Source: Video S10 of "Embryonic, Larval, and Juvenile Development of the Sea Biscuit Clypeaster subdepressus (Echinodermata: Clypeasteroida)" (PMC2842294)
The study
The authors obtain gametes from adult sea biscuits collected in Brazil, raise the embryos and larvae in the laboratory through metamorphosis, and document the anatomy and behaviour of each stage by microscopy and video.

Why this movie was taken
It is part of the description of juvenile behaviour after metamorphosis. It films a living, untreated juvenile of feeding age with sand. Juveniles were kept in small vessels of sea water with a single layer of sand, and plankton or aquarium biofilm was added as food. There are no fluorescent markers. Videos were taken with a camera on a compound microscope or stereomicroscope; polarized light was used in the study to show calcareous parts, but the lighting of this movie is not stated. Single panel, with no labels, clock or scale bar in the frames shown; the juvenile's exact age, playback speed and scale are not given. Nothing in the frames shown identifies the reddish bodies or the small bright spots.

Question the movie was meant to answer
How does a juvenile interact with a sand grain, and which parts of its body are involved?

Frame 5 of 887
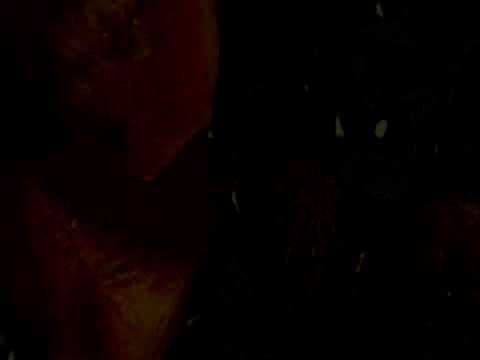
A juvenile sea biscuit meets the sand with several organs. Its body is enclosed in a test of calcite plates bearing spines, which muscles swing on ball-and-socket joints. Tube feet extend when the water vascular system pumps fluid into them, retract by their own muscles, and in other echinoids grip through adhesive secreted at the tip. Around the mouth, the Aristotle's lantern works five calcite teeth. In related clypeasteroids, tube feet and spines move grains, and food comes from the organic film and microalgae on or among them. The movie asks which of these organs the juvenile uses on a grain, and whether it holds, turns, pushes or scrapes it.

At the start, no interaction can be established. Two large, angular, translucent bodies, one tapering to a blunt point toward the other, are probably sand grains, though one frame cannot prove it. The juvenile probably occupies the dark area beside them, where faint mottling could be pigmented tissue. The small, sharply bright slivers could be spines, teeth or other calcite seen in polarized light, or mineral fragments. No tube foot or mouth can be identified with confidence, so coordinated movement will be the best test of what belongs to the animal.

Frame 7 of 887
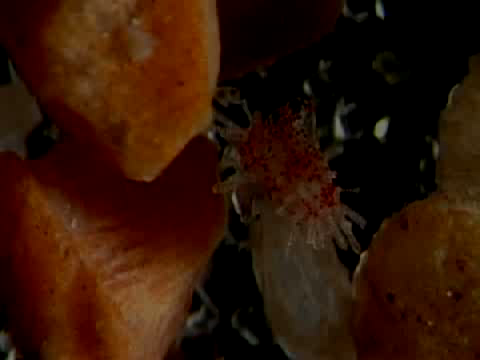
The juvenile can now be identified: it is the small, red-speckled body wedged between sand grains, several of them larger than itself. It appears as the picture brightens, so nothing here shows that it moved. The red specks are probably pigment cells, which in other echinoids carry naphthoquinones such as echinochrome. Short, blunt, translucent rods fan out from its margin and are probably calcite spines. Some overlie the end of a pale, elongated grain, while finer processes on the opposite side reach toward the large angular grain. One thin thread with a brighter tip could be an extended tube foot with its terminal disc, but spines and tube feet cannot yet be separated reliably.

The body seems to overlap the pale grain, so contact is likely, but gripping or pushing is not shown. The earlier note was right to place the animal at the mottling, but most of the bright slivers lie away from its body and are probably mineral fragments rather than spines or teeth.

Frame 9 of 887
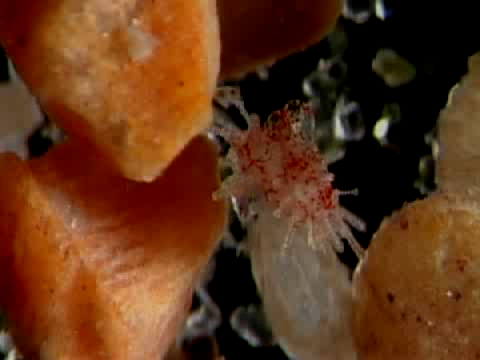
The juvenile settles slightly among the grains, with appendages spread from its margin into the gaps around it. The picture is still brightening, so newly visible parts are not evidence of growth or extension. The grains stay in place, but the body and its appendages together sink by about a twentieth of a body width toward the pale grain and the lower angular grain. Because everything moves as one, this looks like a small shift of the whole body rather than a stroke of particular spines.

The thin process in open water now shows a beaded shaft and a knobbed tip. In other videos of this study's juveniles, short beaded spines with flared, crown-like tips stand beside tube feet whose shafts are clear and whose end discs are much broader. The process matches the crown-tipped spine, its beads being the porous calcite (stereom).

Several stouter rods, probably spines, lie over the pale grain, and the longest now appears to reach the edge of the rounded grain beside it. The animal may therefore touch two grains at once, although overlap in depth could mimic contact. The nearby bright slivers now appear as facets of small translucent grains, which supports their being mineral.

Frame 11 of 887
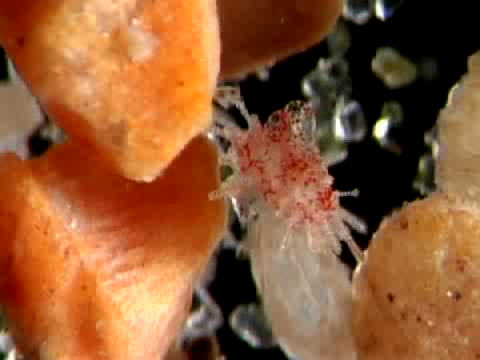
The juvenile is nearly still, with no visible stroke of a spine, bending of a tube foot or shift of a grain; the body only settles a trace further in the same direction. Over two frames this says little about how active it is, and the picture is still brightening, so clearer parts are not new ones.

A process on the side facing the large angular grains now clearly overlies the edge of the lower one, so the animal may touch grains on both sides. Such bracing could steady it without muscular movement, though this is a guess.

The thin process keeps its straight shaft, evenly spaced beads and knobbed tip as the body settles, as expected of a rigid crown-tipped spine. At the end away from the pale grain, dark specks lie over a clear, rounded area, perhaps pigment cells in transparent tissue or a small grain against the body.

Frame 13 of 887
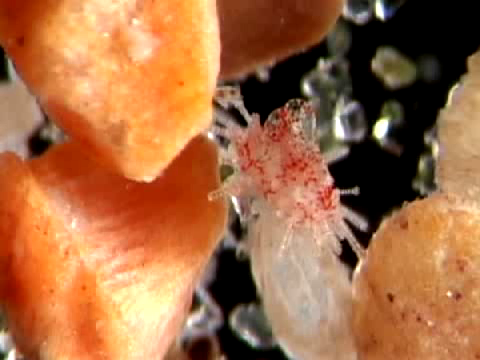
The juvenile is still. Its body, the thin crown-tipped spine in open water and the stouter rods over the pale grain keep the same positions, and so do the grains, so neither a stroke nor a tilt has begun. The slight settling of the previous frames has stopped.

A resting pose with many spines spread costs little effort if the spines are held by the catch tissue around their joints, which in other echinoids can stiffen and lock a spine without continuous muscle work. Whether that is happening here cannot be seen. The longest rod still reaches the edge of the rounded grain, but no grain moves, so the animal is not shown to be pushing or turning one.

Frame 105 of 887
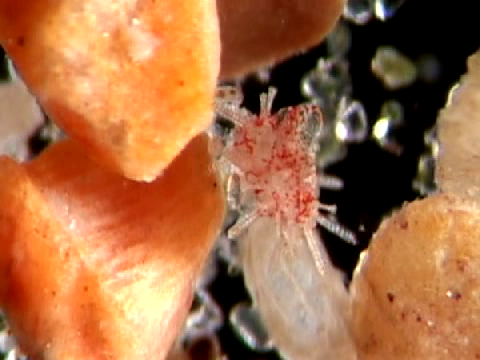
The juvenile first lifts away from the pale grain, holds there, then swings toward the large angular grains. The lift comes early and carries the body about a quarter of its width while the grains barely move. After a pause, the body swings across by a similar distance in the middle of the interval and then settles. Only as that swing ends does the near end of the pale grain shift slightly the same way, opening a gap beside the rounded grain, which stays put. Tube feet or spines could transmit the force; the hidden contact surface prevents a choice.

The banded rods swing at their bases without bending, as muscle-driven spines would. The longest loses its apparent contact with the rounded grain, while another comes to lie over the pale grain. The flared tip of the thin process is now plain, as in the crown-tipped miliary spines of clypeasteroids.

Tube feet also appear. One ending in a rounded disc reaches out beside the pale grain after the lift. Later, round translucent discs lie over the edge of the lower angular grain, and these are probably tube feet touching it. A small clear grain against the body turns as the body swings. The clear, speckled area travels with the animal, so it is attached tissue or a held grain.

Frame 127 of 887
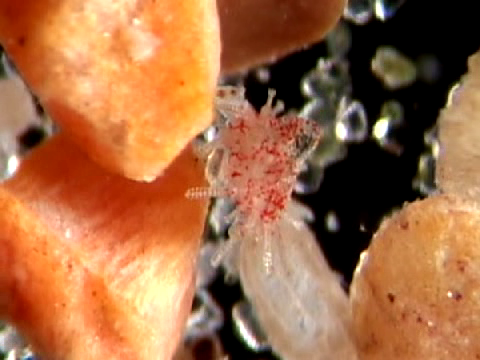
The juvenile displaces the lower angular grain before its body follows. At the start, that grain retreats abruptly by about a seventh of a body width while the body has barely moved toward it, so appendages rather than the advancing body must have driven the first displacement. A banded spine swings against the grain's edge at the same moment, which makes a spine stroke the likeliest cause, although probable tube feet lay on that edge just before. The upper grain stays still, ruling out camera drift.

The body then advances by about a sixth of its width, while the lower grain slides and comes partly back toward it, as if tilting on its support.

Several banded spines sweep the same way around the margin. The one that met the lower grain swings until its tip lies over that grain, then holds there, while those over the pale grain turn too. They rotate far more than the body, so muscles at their bases must be driving them. The pale grain stays where it was. No tooth can be seen working on a grain.

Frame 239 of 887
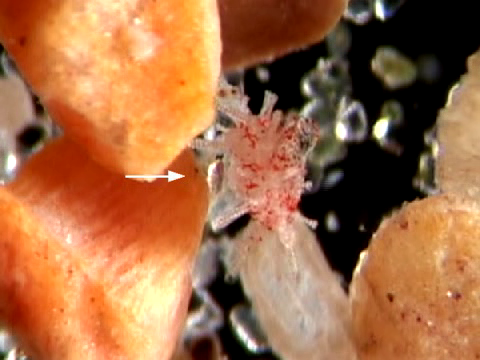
The juvenile presses the lower angular grain farther back, then steps away, and the grain rebounds. Early in the interval the body goes on advancing until that grain stands about a quarter of a body width from where it began. The body then retreats in a short burst and the grain follows it back within the same burst, so the load was holding it out of place. It does not regain its original pose, having turned on its support. After that the body and the large grains hold still for the rest of the interval.

During the press, the spine over the lower grain fades as if it had slipped beneath the grain's edge, and it stands out again on the retreat; prying is possible but not shown. A rounded, pigment-spotted disc appears briefly beside the neighbouring spine and is probably a tube foot. During the hold, a banded spine keeps swinging slowly from the lower angular grain toward the pale grain while the body is steady, so muscle at its base drives it.

A small clear grain lies trapped between body and lower grain. The authors' added arrow points to it, suggesting that this is the grain of interest. Flared, beaded processes at the opposite end spread and close repeatedly and are probably crown-tipped spines.

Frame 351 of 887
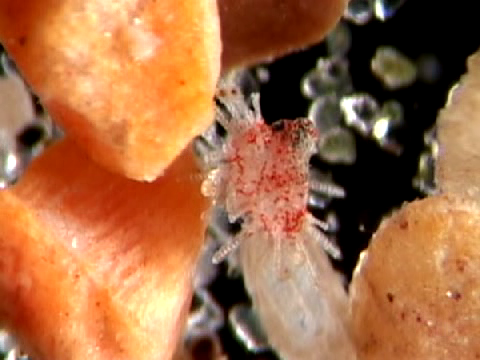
The juvenile rolls in place against the trapped grain, and tube feet probably reach onto the grains as it does so. The branched pigment cells in mid-body travel toward the edge facing the angular grains while the opposite corner barely moves, and a densely speckled flank comes into view with banded spines that had been hidden or pointing elsewhere. Those spines are therefore not new growth. The lower angular grain shifts slightly toward the animal during the roll.

Around the middle of the interval, a soft, pigment-spotted extension with a squared-off, flattened end lengthens over the pale grain. Its tip slides along a grain that does not move, so it belongs to the animal and is probably a tube foot with its disc spread on the surface. Later, rounded translucent outlines appear over the trapped grain and the edge of the lower angular grain, changing shape and place from moment to moment while the grain's bright facet is still visible behind them. Their size and form suit tube-foot discs better than a new face of the grain. The grain's facet also narrows and breaks up, so it may turn a little.

On the open-water side, loose small grains shift rather abruptly in the later half, perhaps nudged by the spines there. The discs overlap the grains, but a grip or pull is not shown, and no tooth can be seen.

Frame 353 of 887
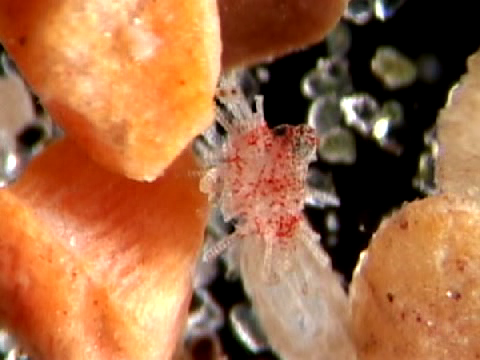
The juvenile twitches toward the pale grain, and its banded spines turn farther than its body does. The body shifts by about a twentieth of its width, and the lower angular grain slips back very slightly with it. On the open-water side, at least two spines turn toward the pale grain, and the lowest ends up lying along that grain's edge. Across the body, the spine near the lower angular grain turns away from the pale grain, so spines on both flanks rotate the same way around the margin. The body shift is too small to account for the swing, so muscles at the spine bases are probably driving it.

The change takes a single step between frames, but the loose grains stay in register and no blend of two poses is visible. A quick twitch is therefore likelier than an edit, although the playback speed is unknown.

The rounded translucent outline over the trapped grain, probably a tube-foot disc, stays in place, and the pale grain shifts slightly at most. The sweep may be repositioning the spines for another push, but this is a guess. No tooth is identifiable.

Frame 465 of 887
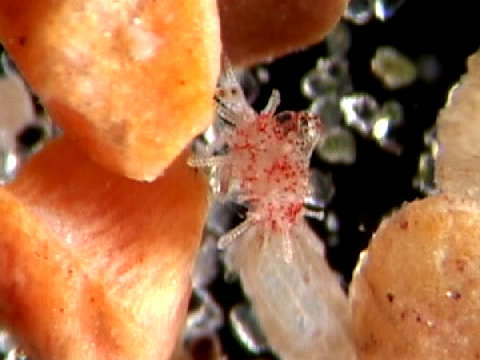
The juvenile moves away from the pale grain in a few quick steps, then holds station while its appendages make small adjustments. Nearly all the displacement, about an eighth of a body width, is over soon after the start; the branched pigment cells then hardly move. The lower angular grain settles back slightly as the animal shifts off it.

A banded spine reaches across to the angular grains. It is first seen dimly, as though behind or beneath the lower grain's edge, and then stands out sharply in the same quick step as the body, so it probably slid free and came to lie over the grain. It then stays nearly fixed, consistent with bracing, though contact is unproven.

The rounded translucent outline over the trapped grain shrinks back at the start, and the grain's long, narrow bright edge reappears behind it. This supports a tube-foot disc withdrawing rather than the grain slipping away; the grain remains between the body and the lower angular grain. Pigment-spotted extensions also change over the pale grain, probably other tube feet. On the open-water side, a thin, flared-tip spine swings modestly to and fro while the body is steady, implying local muscle control.

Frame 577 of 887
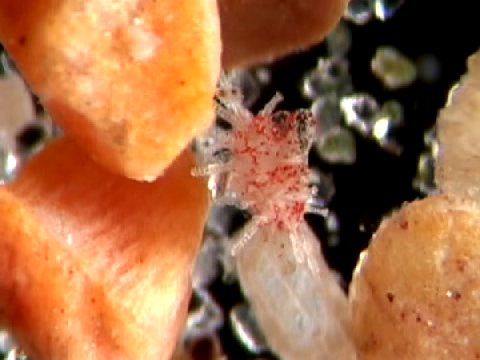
The juvenile mostly holds its place, then sweeps its banded spines together late in the interval. The spine between the angular grains swings toward the lower one, while those over the pale grain swing toward the open-water side, giving the same rotational direction around this part of the margin. The pigment cells move less and unevenly, and the clear, speckled corner looks narrower, so a slight body roll accompanies the sweep but does not account for all of it. Muscles at the spine bases probably drive the rest.

The large grains, including the pale one, stay essentially in place, so this sweep moves the spines over the grain without yet moving the grain. That would suit a repositioning stroke. Pigment-spotted extensions lie on the pale grain beside these spines and are probably tube feet.

Earlier, flared-tip processes spread, swing and close while the body is steady. Their beaded shafts and narrow crowns match the short crown-tipped spines of this species' juveniles, and tilt in depth can explain why some look longer or shorter. No teeth can be seen at work.

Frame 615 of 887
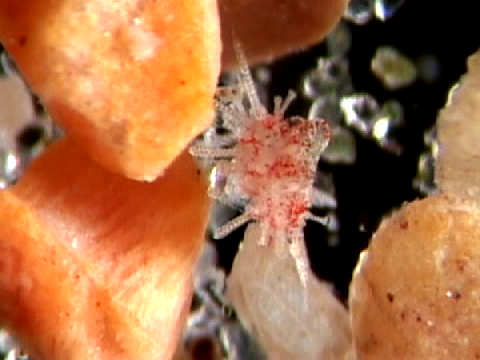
The juvenile steps off the pale grain, then swings the grain's near end toward the lower angular grain with what looks like a power stroke. First the body lifts away in two short steps, about an eighth of a body width in all, while the grain stays put. Then, in the middle of the interval, the near end of the pale grain jumps toward the lower angular grain by about a sixth of a body width while the body moves much less. The other large grains stay still. A grain that moves ahead of the body must be driven by appendages.

The banded spine lying on the grain's corner swings the same way in the same frames, so a muscle-driven spine is a strong candidate. Pigment-spotted pads and a short, round-ended process also lie on or beside the grain throughout, probably tube feet with their discs on its surface. Spines pushing and tube feet pulling therefore both remain open. Late in the interval the body comes back down after the grain.

The body rolls slightly as it returns, and a long tapered spine now points out past the opposite end. It was probably hidden or angled away before. No teeth are visible.

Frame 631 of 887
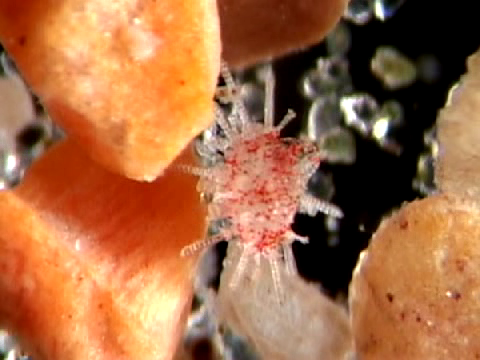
The juvenile follows the pale grain down, then rolls and lunges toward it and the lower angular grain. The body advances from the start, slowly at first and then in a run of quick steps, covering about two fifths of its width. The pale grain turns with it but moves less than the body does, so this part of the stroke does not show which organ carries the load; the body's own advance could be pushing. The other large grains stay put or shift only slightly.

The lower pigment patch travels farther than the body and the clear corner narrows, so the animal rolls as well as slides. The roll brings a banded spine into clear view on the open-water side and hides most of the trapped clear grain.

Rounded translucent outlines lie beside the trapped grain and over the edge of the lower angular grain early on, then shift as the body rolls. They are probably tube-foot discs on those grains, though grip is not shown. A broad, clear pad beside the spines on the pale grain is probably another. The banded rod over the lower angular grain now looks curved, which would suit a tilted or slightly curved spine, since its banding resembles that of the rigid spines. No teeth are visible.

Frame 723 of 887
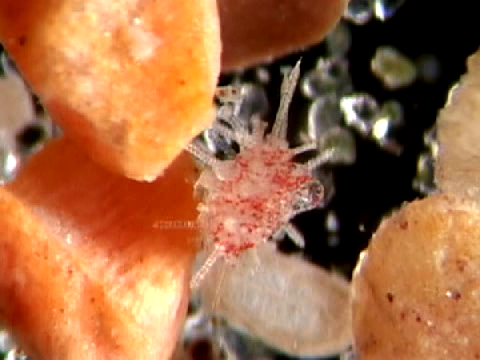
The juvenile first rolls back, then pauses, then turns with its spines in a broad sweep that carries the pale grain farther round. In the rollback the clear corner widens again and travels with the pigmented tissue, so it is probably part of the body rather than a held grain. The near end of the pale grain comes back toward the animal by about a fifth of a body width during this phase. During the pause the body is nearly still while one banded spine over the pale grain swings slightly toward open water, which resembles a recovery stroke.

Late in the interval that spine swings back toward the lower angular grain, and the long tapered spine at the opposite end swings toward open water. Both turn through larger angles than the body, so basal muscles probably add to the body's rotation. The pale grain pivots the same way until most of it lies outside the animal's outline. Body, spines and grain move in the same quick steps here, so the turn alone does not separate pushing spines from pulling tube feet.

The longest spine over the pale grain turns dull while its tip stays in line, as if it had slipped beneath the translucent grain. Pigment-spotted extensions beside it are probably tube feet. Short, flared processes on the open-water flank are probably crown-tipped spines turned in and out of view; no teeth are visible.

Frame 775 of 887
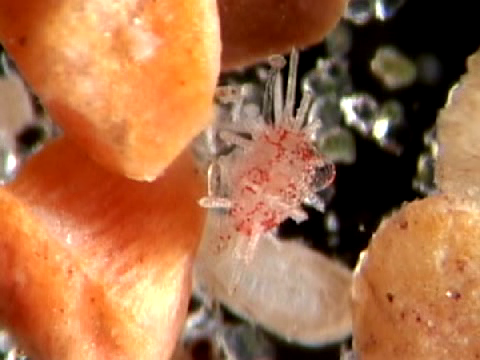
The juvenile reverses its last turn and takes the pale grain partly back with it. Early in the interval the body turns away from the lower angular grain, and the spines at both ends swing back the same way. The pale grain pivots with them, moving closer to the animal while the upper angular and rounded grains stay put. The grain then nearly holds still, so its movement is reversible, as expected if the appendages keep contact through alternating strokes, though tube feet could also be pulling.

A slower roll follows, shifting the pigment cells and bringing more slender spines into view at the opposite end. The short banded rod beside the lower angular grain swings toward the upper one, then partly back, probably by muscles at its base. Near the end, a thin process with a broad, rounded tip stands out among those spines. It is one of the better tube-foot candidates, but it touches no grain convincingly.

Pigment spots now line the clear corner's rim, supporting its identity as body tissue. No teeth are visible.

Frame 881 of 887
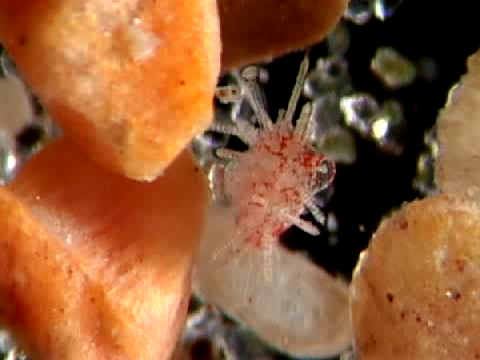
The juvenile rolls about midway through the interval, holds, then partly rolls back near the end as the pale grain slides away from it. As the body rolls, the clear corner narrows, and the short banded spine swings from the lower angular grain onto the pale grain. Two more spines stand out on the open-water flank and then turn slowly toward the pale grain while the body shifts little, so basal muscles probably drive them. The pale grain hardly moves until the rollback, when body and grain separate slightly. This fits spines pushing them apart and is hard to explain by tube feet pulling alone. The short spine dims as the grain slides, as if the grain now covers its tip, so part of the contact is hidden.

At the opposite end, a tube foot works on a small grain. Its translucent shaft and rounded disc match the tube feet in the study's other videos. It extends early, then shortens, and its disc comes to rest against a small spotted grain at the edge of the upper angular grain. After a short stay it swings clear and lengthens again. That is touch and release; the small grain does not visibly move, so a pull is not shown. Another rounded disc appears briefly end-on over the open-water flank and may be a second tube foot. No teeth are visible.

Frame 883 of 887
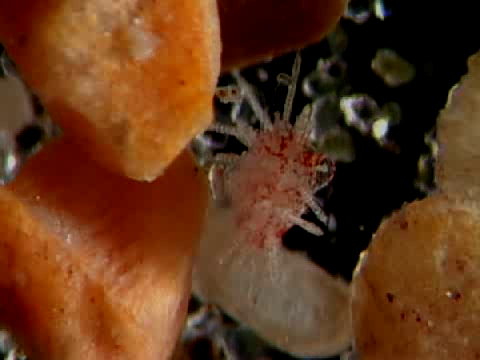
The juvenile holds its body and the pale grain nearly still while appendages at the opposite end keep working. The long spine there swings a few degrees toward the angular grains, although the pigment cells beside its base barely shift, so muscles at its base probably drive it. The spines on the open-water flank adjust only slightly.

A rounded, clear-centred tip now stands out beside that long spine, on a short stalk that appears to bend out from it or cross it. In the previous frame a similar rounded end lay next to the neighbouring spine and is no longer distinct there, so this may be the same tube foot swung across, or a second one emerging from behind. A soft, hydraulically inflated tube foot could bend like this, whereas a calcite spine could not, which strengthens that identification. The tip touches no grain, so it may be searching rather than gripping. The picture is dimming, so fainter structures have not necessarily withdrawn.

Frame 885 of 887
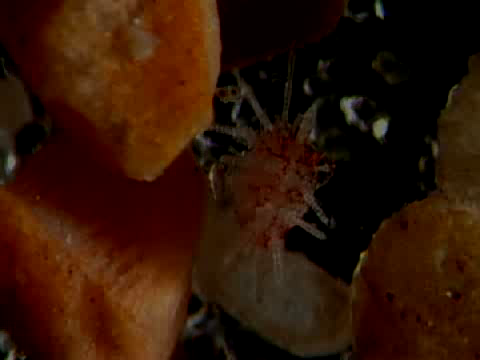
The juvenile keeps its body and the pale grain nearly still as the film fades out, with at most small appendage adjustments. The long spine at the opposite end stands a few degrees nearer the angular grains, continuing its earlier swing while the pigment cells at its base barely shift, so basal muscles probably still drive it. The open-water spines hold almost the same angles.

The rounded tip beside the long spine is no longer distinct, and the spine's outline looks slimmer. A tube foot bending away or withdrawing would explain both, but the dimming could hide a thin, translucent foot, so withdrawal is not shown.

The movie therefore ends with spines as the best-supported movers of the pale grain. The probable tube feet reach and bend without a demonstrated grip, and no teeth are seen working.

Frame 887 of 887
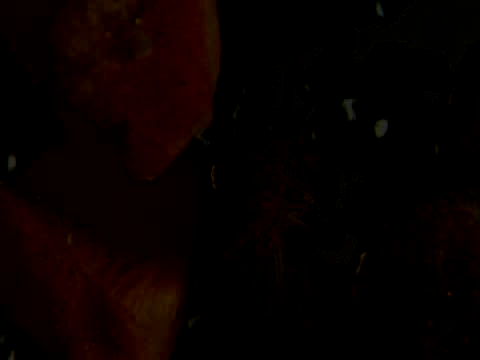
The juvenile shows no detectable change before the film fades almost to black. Its pigmented tissue leaves only a faint trace in the same place. The spines, the probable tube feet and the pale grain's outline are too dark to follow, so their disappearance says nothing about withdrawal, release or rest.

This last frame therefore leaves the earlier reading unchanged. Across the movie, the juvenile rolled and turned its body while its spines swept, probably by muscles at their bases. It displaced the lower angular grain and repeatedly turned the pale grain, each time at first with little movement of its own body, so appendages must have driven them. Spine pushing is the best-supported mechanism. Probable tube-foot discs also lay against the trapped grain, the lower angular and pale grains and a small spotted grain, so tube feet touch the sand and may help move it. Adhesive grip by the tube feet and scraping by the lantern's teeth were not shown, so the movie supports handling of grains more clearly than feeding.

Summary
The juvenile works its way among sand grains, several larger than itself, using appendages around a rigid test. Spines are calcite levers swung by muscles at their bases; tube feet are soft and moved by fluid pressure. It first lifted off the pale grain and then swung toward the angular grains (13–105). The lower angular grain jumped back by about a seventh of a body width as a spine met it, before the body followed (105–127). Further pressing displaced that grain by about a quarter of a body width, and it rebounded partway when the juvenile stepped back (127–239). The body then rolled against a small trapped clear grain while rounded, probable tube-foot discs came and went over it (239–357). After a long quiet period the juvenile stepped off the pale grain, whose near end then swung toward the lower angular grain ahead of the body (577–615). The animal followed it down and turned it until most of it lay outside its outline (615–723). The grain swung partly back by 775, then body and grain separated slightly by 881. Playback speed is unknown, so rates cannot be given.

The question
The movie answers this partly. The juvenile pushes, turns and shifts grains while rolling its own body. Its spines are the best-supported movers: in two episodes (105–113 and 597–609) a grain moves before the body does, as a banded spine swings against or over it. Between 615 and 631 the body moves more than the pale grain, so that part does not separate the organs. Tube feet are involved too. Probable discs or pads lie on the lower angular grain (83–103), the pale grain (271–297, 577–619) and the trapped grain marked by the authors' arrow (311–357, 615–641), and one disc rests against a small spotted grain and then leaves it (855–869). None is shown pulling a grain, so their share of the force is open. No mouth or teeth are seen, so feeding is not shown.

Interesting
First, spines on different flanks often rotate the same way around the margin (127, 577, 723). This could reflect neural coordination, though body roll adds to the appearance. I am moderately sure. Tracking each spine relative to the test, with and without muscle relaxant, would test it.

Second, the small juvenile moves grains as large as or larger than itself, and the lower angular grain ends displaced from its starting position. Some spines look dim while they cross a translucent grain, as if they had slipped beneath it, so prying may add to pushing. Bracing against neighbouring grains may provide the reaction force. The movement is clear; prying and bracing are guesses. Filming from below, with single grains or with neighbours removed, would test them.

Third, a clear, dark-speckled corner with pigment spots along its rim travels with the body and changes width as it rolls (105, 465, 723). It is probably transparent body tissue, perhaps thinly calcified, but an attached grain is not excluded. Polarized light, calcein labelling and a juvenile filmed without sand would separate these.

